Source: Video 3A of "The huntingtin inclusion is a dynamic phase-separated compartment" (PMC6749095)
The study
The authors express exon 1 of human huntingtin with an expanded tract of 72 glutamines, fused to GFP (mHtt(72Q)-GFP), in living budding yeast (Saccharomyces cerevisiae), and use fluorescence microscopy to study the aggregates this protein can form and the behaviour of material in them.

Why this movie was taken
It is the single-colour control for two-colour movies of cells that also carry the disaggregase Hsp104 tagged with mCherry. The cells here express mHtt(72Q)-GFP only, with no mCherry. Green reports mHtt(72Q)-GFP; the red channel is recorded with the settings later used for Hsp104-mCherry. Two panels side by side show the same field: green left, red right. Live spinning-disk confocal imaging; green and red taken alternately, 200 ms exposure each. The clip holds 35 time points spanning 14 s, played five times in a row, so jumps back to the start are loops. No clock or scale bar is visible in the frames supplied; the caption gives each image as 5.7 µm wide, which seems small for whole yeast cells, so the scale is uncertain.

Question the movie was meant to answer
In cells carrying only the green fusion, what is recorded in each channel over time?

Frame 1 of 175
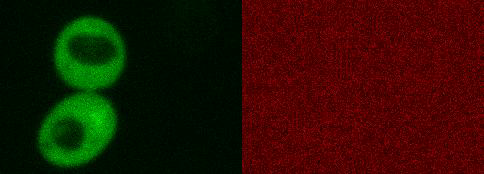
These two budding yeast cells are making the polyglutamine-expanded huntingtin fragment mHtt(72Q)-GFP, and most of it is still dispersed through their cytoplasm. Expanded glutamine tracts promote self-association, so such proteins can exist as soluble molecules, small oligomers or larger assemblies; in yeast, chaperones and the disaggregase Hsp104 influence which form prevails. Both cells show broad, fairly even GFP signal around one large compartment that largely excludes the fusion, probably the vacuole, since no membrane or nuclear marker confirms it. The cells touch and may be mother and daughter, but a shared cytoplasm cannot be established.

The lower cell also holds a brighter, soft-edged patch in the cytoplasm on the far side of its vacuole. This could be a loose local accumulation of mHtt(72Q)-GFP or a denser inclusion partly out of focus; whether it moves or changes shape over the next seconds should help distinguish these.

Neither cell carries mCherry, and Hsp104 is untagged, so the red channel says nothing about where Hsp104 is. It tests whether GFP bleed-through or autofluorescence could mimic Hsp104-mCherry. Here it shows only field-wide noise, with no cell outline and no counterpart to the bright patch.

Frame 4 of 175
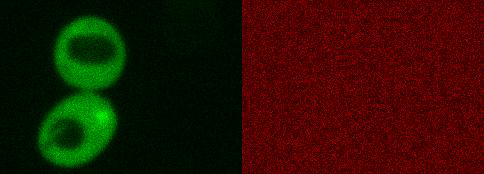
The lower cell's mHtt(72Q)-GFP patch now behaves like a dense body that moves within the cytoplasm. Over about 1.2 s its soft glow brightens slightly, weakens, then gathers into a brighter, narrower but still hazy spot nearer the cell edge, still on the side away from the vacuole. The most likely explanation is an existing assembly drifting toward the thin confocal section. This favours an out-of-focus inclusion over a loose local accumulation. Rapid condensation is not excluded in a single optical plane, but a blur that fades before it tightens fits movement in depth better.

The surrounding cytoplasm shows no clear depletion, so much of the fusion remains dispersed alongside the particle. Thermal motion and cytoplasmic stirring could both move it, and so short a stretch cannot separate them.

The red channel still shows only noise, even with the spot at its brightest so far, so bleed-through from this particle is undetectable here.

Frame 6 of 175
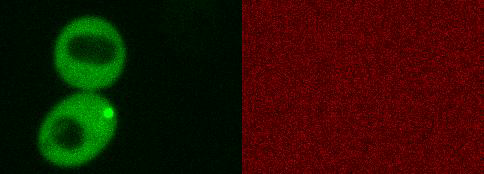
The lower cell's mHtt(72Q)-GFP assembly keeps drifting, and it now sits almost at the cell edge as a compact, round body with a sharp outline. Over about 0.8 s it shifts outward by roughly a tenth of the cell's width and narrows from a haze to about half that width in two steps. Blur resolving while the body also moves sideways fits one pre-existing particle entering the optical section. New growth is less likely, because recruitment would enlarge the spot and the surrounding dispersed fusion shows no matching loss.

The speed suggests that the particle is not firmly anchored, though random motion cannot yet be told from transport. Its roundness would suit a fluid-like condensate, but a small solid aggregate blurred by the optics would look similar.

The red channel stays at noise level with the particle in focus, so even this dense GFP source gives no visible bleed-through.

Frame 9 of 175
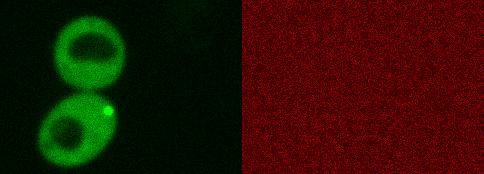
The lower cell's mHtt(72Q)-GFP particle has stopped travelling outward and now jiggles in place just inside the cell edge. Over about 1.2 s it shifts slightly outward, then back, then along the edge toward the neighbouring cell, with a net move of only about a fifth of its own diameter. These changes of direction fit thermal motion in crowded cytoplasm better than sustained transport. The nearby cortex probably limits how far it can go, though a loose attachment there would look similar over so short a time.

The particle stays round and about the same size, and the dispersed fusion around it shows no visible loss. Neither growth nor dissolution is therefore evident, as expected for an assembly that was already formed and now stays in the optical section.

In the upper cell, the probable vacuole goes from a tilted oval to a flatter-bottomed dome, consistent with a deformable organelle shifting through the plane. The red channel still shows no counterpart to the particle.

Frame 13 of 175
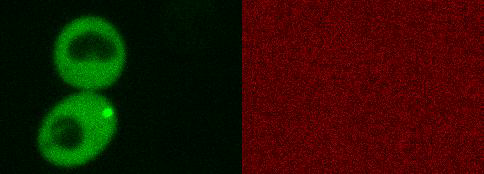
The lower cell's mHtt(72Q)-GFP particle keeps jiggling beneath the cell edge. Over about 1.6 s it first moves slightly toward the neighbouring cell, then reverses and ends a little farther from it, again a net shift of only about a fifth of its diameter. A second reversal strengthens the case for confined thermal motion over directed transport, although a flexible tether would give the same path. Its outline is slightly less round at the end, which could be motion during the exposure or a small focus change, so it is not evidence of a liquid-like shape change.

In the upper cell, the probable vacuole's flat side becomes notched, and fusion-containing cytoplasm pushes into the dark area. The notch deepens over successive time points, so it exceeds frame-to-frame flicker. Probably a lobed vacuole is turning through the plane or being indented by its surroundings; fission cannot be inferred.

Dispersed GFP remains strong, and the red channel still shows no cell or particle.

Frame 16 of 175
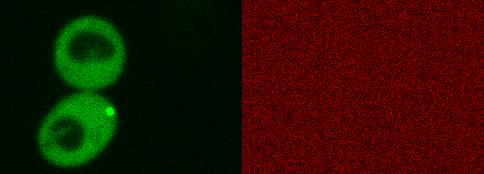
The upper cell's probable vacuole keeps its indentation over this 1.2 s, and the fusion-containing cytoplasm there reaches deeper into the dark area as a brighter but blurred tongue, while the opposite side of the organelle domes outward. The profile stays in one piece, so nothing here supports fission. Cytoplasm pressing into a soft, lobed organelle, or a fold of it tilting into the optical section, would look this way. In the lower cell, a faint streak of mHtt(72Q)-GFP becomes clearer across the dark compartment. It is probably a thin fold of cytoplasm between vacuole lobes, or cytoplasm just above or below the plane, rather than fusion protein inside the vacuole; a membrane marker would be needed to decide.

The lower cell's particle moves outward by roughly a third of its diameter, mostly in the first two steps, then holds its place beneath the cell edge. It rounds up again, but its bright area also shrinks by about a third. Its outer part probably leaves focus, since the dispersed fusion does not brighten beside it. The path still fits confined thermal motion, with weak tethering possible. The red channel shows no counterpart to cell or particle.

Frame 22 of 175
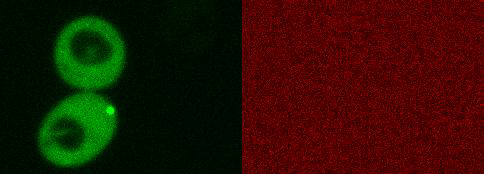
The upper cell's probable vacuole closes over its indentation, leaving the intruding mHtt(72Q)-GFP signal as a faint island inside the dark area. The tongue stays joined to the cytoplasm for the first 0.8 s, then dark space appears on its outer side and the organelle changes from a flat-sided oval to a narrower, deeper outline bulging toward the lower cell. An indentation cut obliquely as the organelle turns through the plane would look detached in this way while remaining continuous with the cytoplasm above or below. A true pinched-off pocket is possible, but one plane cannot show it. In the lower cell, the streak persists but tilts, which suits a flexible cytoplasmic fold between vacuole lobes.

The lower cell's particle is now nearly stationary beneath the cell edge. Over about 2.4 s it edges toward the neighbouring cell, then drifts partly back and outward, within about a third of its diameter. This range is narrower than before, so it is probably trapped by the cortex and crowded cytoplasm, or weakly attached there; the path cannot separate these. It stays compact and round, and its bright area swells and shrinks slightly, as small wobbles in depth would make it do.

The red channel remains noise, its patchy texture matching neither cell nor particle.

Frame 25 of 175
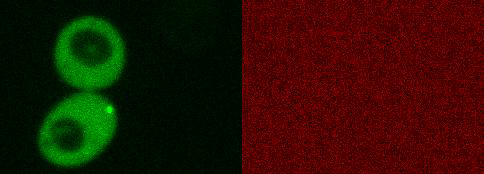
The lower cell's mHtt(72Q)-GFP particle stays confined beneath the cell edge, but over about 1.2 s it probably begins to slip out of the optical section. It shifts sideways by only a small fraction of its diameter, slightly inward and toward the neighbouring cell, while its bright area shrinks at each step to a little under two thirds. Partial dissolution would also shrink it, but a small movement in depth is the simpler explanation at this speed, and the dispersed fusion nearby does not visibly brighten. The apparent trapping therefore describes sideways motion only, since the particle may still be free to move in depth.

Both probable vacuoles look rounder. The upper cell's bulge toward the lower cell deepens, with the faint island of GFP signal still near its centre, and in the lower cell the cytoplasmic streak fades back toward one side of the dark compartment. Soft, lobed organelles shifting through the plane remain the best explanation.

The red channel still shows neither cell nor particle.

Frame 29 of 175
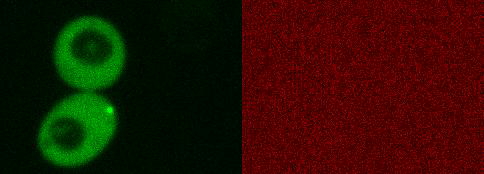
The lower cell's mHtt(72Q)-GFP particle stays confined beneath the cell edge, with a sideways shift over about 1.6 s that barely exceeds flicker. Its shrinking pauses: it holds the same reduced bright area for about 1.2 s and looks slightly smaller and dimmer only at the end, without regaining its earlier size. A particle resting partly outside the optical section would do this, whereas steady dissolution should have continued. Dispersed fusion persists beside it without visible enrichment or depletion, so any exchange between the two pools is not visible here; balanced exchange would leave both looking unchanged.

The upper cell's probable vacuole keeps its faint central island of signal and changes little. In the lower cell, the cytoplasmic streak blurs into a weak haze, again consistent with a fold leaving focus.

The red channel's changing texture follows neither cells nor particle, so no GFP bleed-through is evident.

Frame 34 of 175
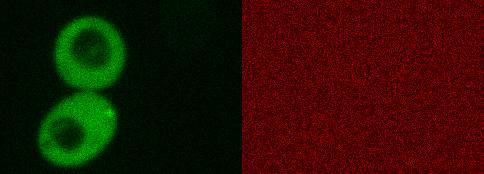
The lower cell's mHtt(72Q)-GFP particle is now probably moving mostly out of the optical section, which shows that its confinement beneath the cell edge does not fix it in depth. It dims slightly over the first 0.4 s, then fades over the next three steps to a glow barely above the dispersed fusion, and finally brightens a little, slightly farther from the neighbouring cell. A graded loss that partly reverses fits a body wobbling at the limit of focus. Dissolution within a second or two is possible, but the cytoplasm around it does not visibly brighten, and the small rebound would then need new assembly. Photobleaching fits poorly, since the dispersed GFP stays strong.

The upper cell's probable vacuole becomes rounder and fuller toward the lower cell, and its central haze spreads. The lower cell's cytoplasmic streak briefly returns, then fades. Both suit soft organelles shifting through the plane.

The red channel shows neither cells nor particle, whether the particle is bright or faint, so GFP leaves no visible bleed-through at these settings.

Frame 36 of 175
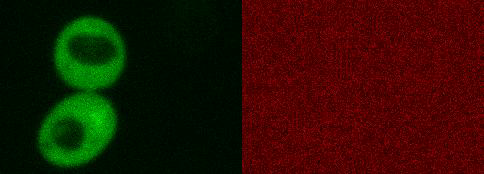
The apparent jump here is the recording restarting, so the cells did not reshape the vacuole or rebuild the patch within 0.4 s. The last real step ends at frame 35, where the lower cell's mHtt(72Q)-GFP particle is still beneath the cell edge but fainter than one time point earlier. That weakly supports continued wobbling out of the optical section, though dissolution is not excluded.

The restart sets the beginning beside the end. Over about 14 s, the particle went from a soft patch deeper in the cytoplasm to a faint focus at the edge, and the upper cell's probable vacuole from a wide oval to a round profile of nearly the same area, as a reshaped or turned organelle would give. Dispersed fusion lost only about 3% of its brightness, so neither marked bleaching nor large-scale recruitment into the particle is evident. The red channel shows no cell or particle at either end, so visible GFP bleed-through is absent throughout this control.

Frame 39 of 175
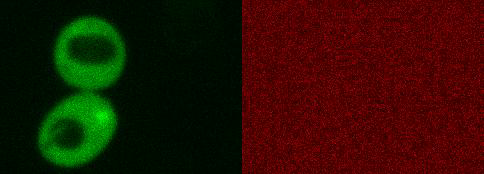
This is the opening 1.2 s replayed, so the lower cell's mHtt(72Q)-GFP particle is not returning after its late fading. Seen again, its soft glow brightens slightly, weakens, then tightens into a brighter, still hazy spot nearer the cell edge. That is only the start of its coming into focus, so its appearance is graded, like the fading near the end of the recording. One particle crossing a thin optical section would explain both changes, whereas the alternative needs rapid condensation and later rapid dissolution, with no visible change in the dispersed fusion either time. Movement in depth therefore remains the simpler reading, though a single plane cannot prove it.

The lower cell's dark compartment already has a faint GFP streak on the side away from the particle, so the probable cytoplasmic fold described later was present early and did not form during the movie. The red channel again shows no counterpart to the cells or the hazy spot.

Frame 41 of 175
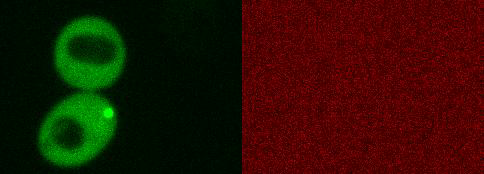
This replays the stretch in which the lower cell's mHtt(72Q)-GFP particle comes fully into focus, so nothing new is happening in the cells. Its haze tightens over two 0.4 s steps to about half its starting width. The spot narrows as it brightens, as expected for one body entering the optical section, whereas growth by recruitment would tend to enlarge it.

It moves outward by somewhat less than its own bright diameter in about 0.8 s. Each step is only a little longer than its largest later step beneath the cell edge, so the difference lies in direction: here two steps run the same way, whereas later ones tend to turn back. Two aligned steps can arise by chance and do not require transport; the edge probably limits further outward movement.

Midway, a faint glow trails on its inner side, then disappears. This is probably blur from motion during the exposure; a second, weaker assembly passing through or merging cannot be excluded.

The red channel again shows no counterpart.

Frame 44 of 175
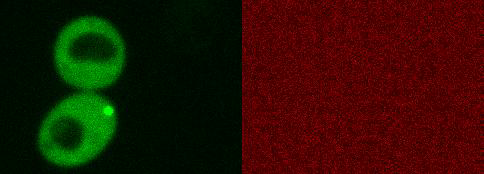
This replays the stretch in which the lower cell's mHtt(72Q)-GFP particle jiggles beneath the cell edge, so nothing new happens in the cells. The particle again steps slightly outward, back, then toward the neighbouring cell, staying compact and round. Meanwhile the upper cell's probable vacuole changes from a tilted oval to a flat-bottomed dome over the last two steps, its far side doming first and its near side levelling after. Both cell outlines and their contact stay put, so sideways drift of the sample cannot explain either change; the particle and organelle are moving within their cells.

The even cytoplasm around the particle is weak evidence about exchange. GFP diffuses at 3–14 µm²/s in bacteria (PMC3182251), and at similar rates soluble fusion would cross a yeast cell in about a second, so it could refill a local deficit before it showed. Nor does a nearly steady size show that growth is absent, because mHtt inclusions in yeast have been seen to enlarge over hours (PMC8368079), far too slowly to register here.

The red channel again shows no counterpart to cells or particle.

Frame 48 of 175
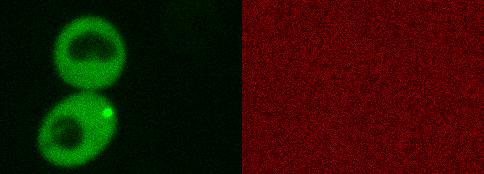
The lower cell's mHtt(72Q)-GFP particle again jiggles beneath the cell edge in this replay, so nothing new happens in the cells. Its steps are uneven: it barely moves at first, shifts slightly toward the neighbouring cell, pauses, then makes most of its reversal in the last 0.4 s. Irregular steps that change direction fit confined thermal motion or a flexible tether better than steady transport. The particle already looks slightly oval before that largest step, so motion blur is less convincing than I suggested earlier; a focus change or a truly uneven body is also possible.

In the upper cell, cytoplasm indents the flat side of the probable vacuole gradually over the last three steps. This timing does not follow the particle's, as expected if the neighbouring cells' contents move independently rather than the whole sample shifting in focus.

The red channel still shows no counterpart, meaning any bleed-through lies below its noise and compression texture, not that it is zero.

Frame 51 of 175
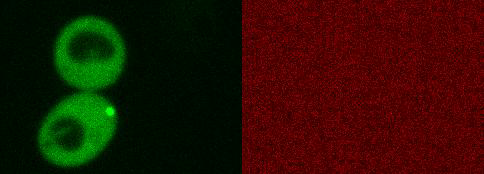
This replays the stretch in which the lower cell's mHtt(72Q)-GFP particle resettles beneath the cell edge while both probable vacuoles change profile, so nothing new happens in the cells. The particle makes its outward shift, about a third of its diameter, in the first two 0.4 s steps and then nearly holds. Its oval outline rounds up as its bright area shrinks by about a third. A rigid, uneven body tumbling or changing focus could do this as easily as a liquid droplet relaxing, so the shape does not reveal its material state.

The upper cell's indentation persists, and its blurred tongue of signal brightens and reaches farther into the dark area as the opposite side domes. That fits cytoplasm tilting into the section within a fold of the organelle. In the lower cell, the GFP streak sharpens as a dark strip opens on its side toward the neighbouring cell. A streak with dark space on both sides strengthens the reading of cytoplasm folded between vacuole lobes, though cytoplasm above or below the plane remains possible.

The red channel still shows no counterpart to cells or particle.

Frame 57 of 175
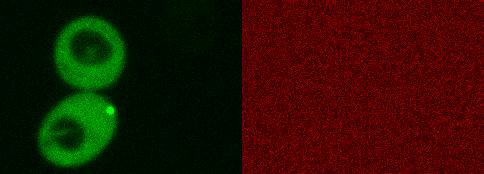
The upper cell's probable vacuole is changing profile rather than swelling in this replay, so nothing new happens in the cells. Over about 2.4 s, mostly in the second half, it goes from a wide oval with an indented side to a narrower, deeper outline bulging toward the lower cell. It loses width as it gains depth and its area in the section stays nearly constant, which fits a soft organelle turning or deforming through the plane better than water uptake. The tongue of GFP signal in its indentation becomes an island surrounded by dark space about midway, as an infolding cut at a changing angle would. Reshaping this fast also favours a vacuole over a nucleus, though neither is marked.

The lower cell's mHtt(72Q)-GFP particle creeps toward the neighbouring cell by roughly a quarter of its diameter, then returns part of the way and slightly outward. Several small steps in one direction can arise from random motion, so this brief run does not require transport. The lower cell's streak stays clear and tilts late, as a flexible cytoplasmic fold might.

The red channel's patches change without matching cells or particle.

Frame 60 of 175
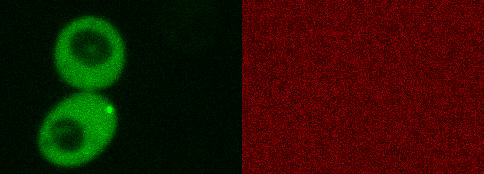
The lower cell's mHtt(72Q)-GFP particle probably shifts in depth while staying confined beneath the cell edge in this replay, so nothing new happens in the cells. It moves sideways by only a small fraction of its diameter over about 1.2 s, yet its bright area falls step by step to under two thirds. The dispersed fusion beside it does not brighten, and the change is fast for an assembly of this kind: when yeast were made to degrade cytoplasmic mHtt, inclusions lost material over hours (PMC8368079). A small focus change needs only motion. Apparent size follows focus as well as protein content, so it is poor evidence for or against growth.

The upper cell's probable vacuole rounds up over several steps, while the lower cell's streak retreats toward one side of its dark compartment, as a cytoplasmic fold leaving the plane might.

The red channel still shows no counterpart. Bleed-through from a similarly bright particle should therefore not produce a visible false Hsp104-mCherry focus, though a much brighter inclusion is untested here.

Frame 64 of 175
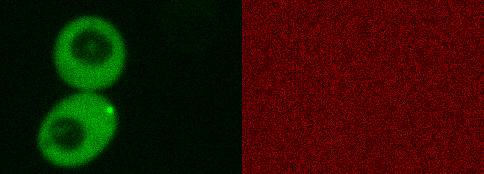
The lower cell's mHtt(72Q)-GFP particle stays confined beneath the cell edge in this replay, so nothing new happens in the cells. Over about 1.6 s it hardly shifts sideways, keeps a compact bright focus through most of the interval, and looks slightly smaller only at the last step. That pattern again suits small wobbles in depth better than progressive dissolution, though one small change at the end is close to flicker.

The upper cell's probable vacuole holds its shape, and its faint central haze stays in nearly the same place. Cytoplasm above or below the plane remains likely, but a persistent haze could also be weak signal inside the organelle, which a single plane cannot exclude. In the lower cell, the streak softens into a diffuse haze, as a fold leaving focus would.

The red channel's patches resemble compression texture and match neither cell nor particle.

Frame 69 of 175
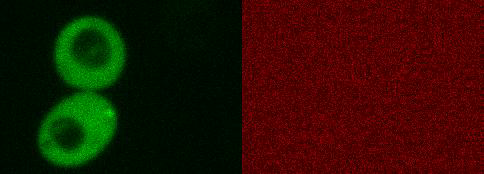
The lower cell's mHtt(72Q)-GFP particle probably moves partly out of the optical section and back while staying confined beneath the cell edge; this is a replay, so nothing new happens in the cells. It dims slightly in the first 0.4 s step, fades over the next three to a faint glow, and ends as a small focus again, somewhat farther from the neighbouring cell. Reversal suits wobble in depth better than dissolution, and photobleaching would not reverse this way, although the rebound is small.

The upper cell's probable vacuole grows rounder and fuller toward the lower cell as its central haze spreads. Haze that changes along with the profile favours out-of-plane or infolded cytoplasm over a fixed signal inside the organelle. The lower cell's streak returns briefly, then fades.

The red channel shows no counterpart at any particle brightness.

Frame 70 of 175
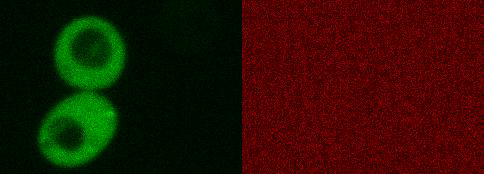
The lower cell's mHtt(72Q)-GFP particle dims again in the recording's last 0.4 s step, so the recovery in my last note was brief. This is a replay, and nothing new happens in the cells. A small, distinct focus becomes a faint, soft glow at the same place beneath the cell edge, while the dispersed fusion around it stays about as bright. Dimming, partial recovery and renewed dimming suit a particle wobbling near the limit of the optical section better than steady dissolution. The recording ends here, so its later fate is unknown, and a faint last image is not evidence that the assembly was cleared.

Both probable vacuoles keep nearly the same profile over this step, so the dimming probably reflects the particle's own movement rather than a large focus shift of the whole field.

The red channel changes only in its noise and compression texture, with no counterpart to either cell or the particle.

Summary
Two yeast cells keep most of their mHtt(72Q)-GFP dispersed through the cytoplasm and largely out of one big compartment, probably the vacuole. The lower cell also holds one dense assembly, so both forms coexist. It is a soft glow at 0 s, sharpens near the cell edge between about 1.2 and 2 s, then jiggles there with small reversals. Its bright area shrinks unevenly, with partial recoveries, to about a third by 9.6 s; it then fades between about 11.6 and 12.8 s, partly rebounds, and is faint at 13.6 s. One existing particle moving through a thin optical section explains this better than rapid condensation and dissolution, though one plane cannot prove it. The dispersed signal loses only about 3%, so bleaching is a poor explanation. In a companion single-plane movie, a focus likewise disappears and reappears. Chaperones and Hsp104 are known to influence such assemblies in yeast, but their action is not visible here.

The upper cell's vacuole profile flattens by about 3.2 s and is notched from about 4.4 s to 6.8 s. The cytoplasm in the notch then appears as a faint island inside the dark area, and the outline is round by the end. Its area in the section stays within about a tenth, consistent with a soft organelle turning or deforming through the plane. Later frames only replay these 14 s.

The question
The movie answers this clearly for what is visible, and only partly as a measurement. Green records dispersed mHtt(72Q)-GFP in both cells at all 35 time points, plus one moving particle in the lower cell, whose apparent brightness varies (frames 1, 6, 16 and 35). A third cell nearby is only just visible, at about 3% of their signal; it may make little fusion or lie out of focus. Red shows only noise and compression texture in any single image, with no cell outline and no focus, even when the particle is bright (frame 16). Averaging all 35 red images leaves a difference between cells and background of only about one grey level in 84, too close to compression artefacts to call signal. Frames 36–175 repeat frames 1–35 and add no evidence.

A similar GFP particle should therefore not create a visible false Hsp104-mCherry focus at these settings. Companion Video 3B, with Hsp104-mCherry, shows plain red signal in the cell, so that channel can report the tag, although display scaling may differ. Weaker bleed-through needs raw intensities, and much brighter inclusions are untested. The green display is saturated at the particle from about 1.6 to 11 s, so its true brightness cannot be read then.

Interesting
1. The particle moves outward by somewhat less than its bright diameter in 0.8 s, then stays confined beneath the cell edge. Once there, its mean squared displacement rises for about 1.2 s and then levels off, which supports confinement in the plane; movement in depth is apparently less restricted. It could be hemmed in by cortex and crowding, or weakly tethered; confinement is fairly sure, its cause is not. Fast three-dimensional tracking, with and without actin disruption by latrunculin, could separate these.

2. The particle coexists with abundant dispersed fusion, but the movie cannot say whether it grows, shrinks or exchanges. Its apparent size follows focus, and mHtt inclusions in yeast have been seen to grow or shrink over hours (PMC8368079), so 14 s is too short. Its round outline is blurred by the optics and does not reveal a liquid or solid state. Photobleaching the particle, then separately the cytoplasm, would measure exchange; 1,6-hexanediol would be weaker evidence about material state.

3. Both dark compartments change profile within seconds, and GFP streaks or an island appear inside them. In the upper cell the island follows directly from a notch, so infolded cytoplasm, or cytoplasm above or below the plane, is likely; fusion inside the vacuole is less likely. Pinching-off of such infoldings is known from microautophagy (PMC12934144), but nothing here shows it. I am moderately sure. A vacuole-membrane marker such as FM4-64, with fast z-stacks, would decide, and a nuclear marker would confirm the organelle's identity.

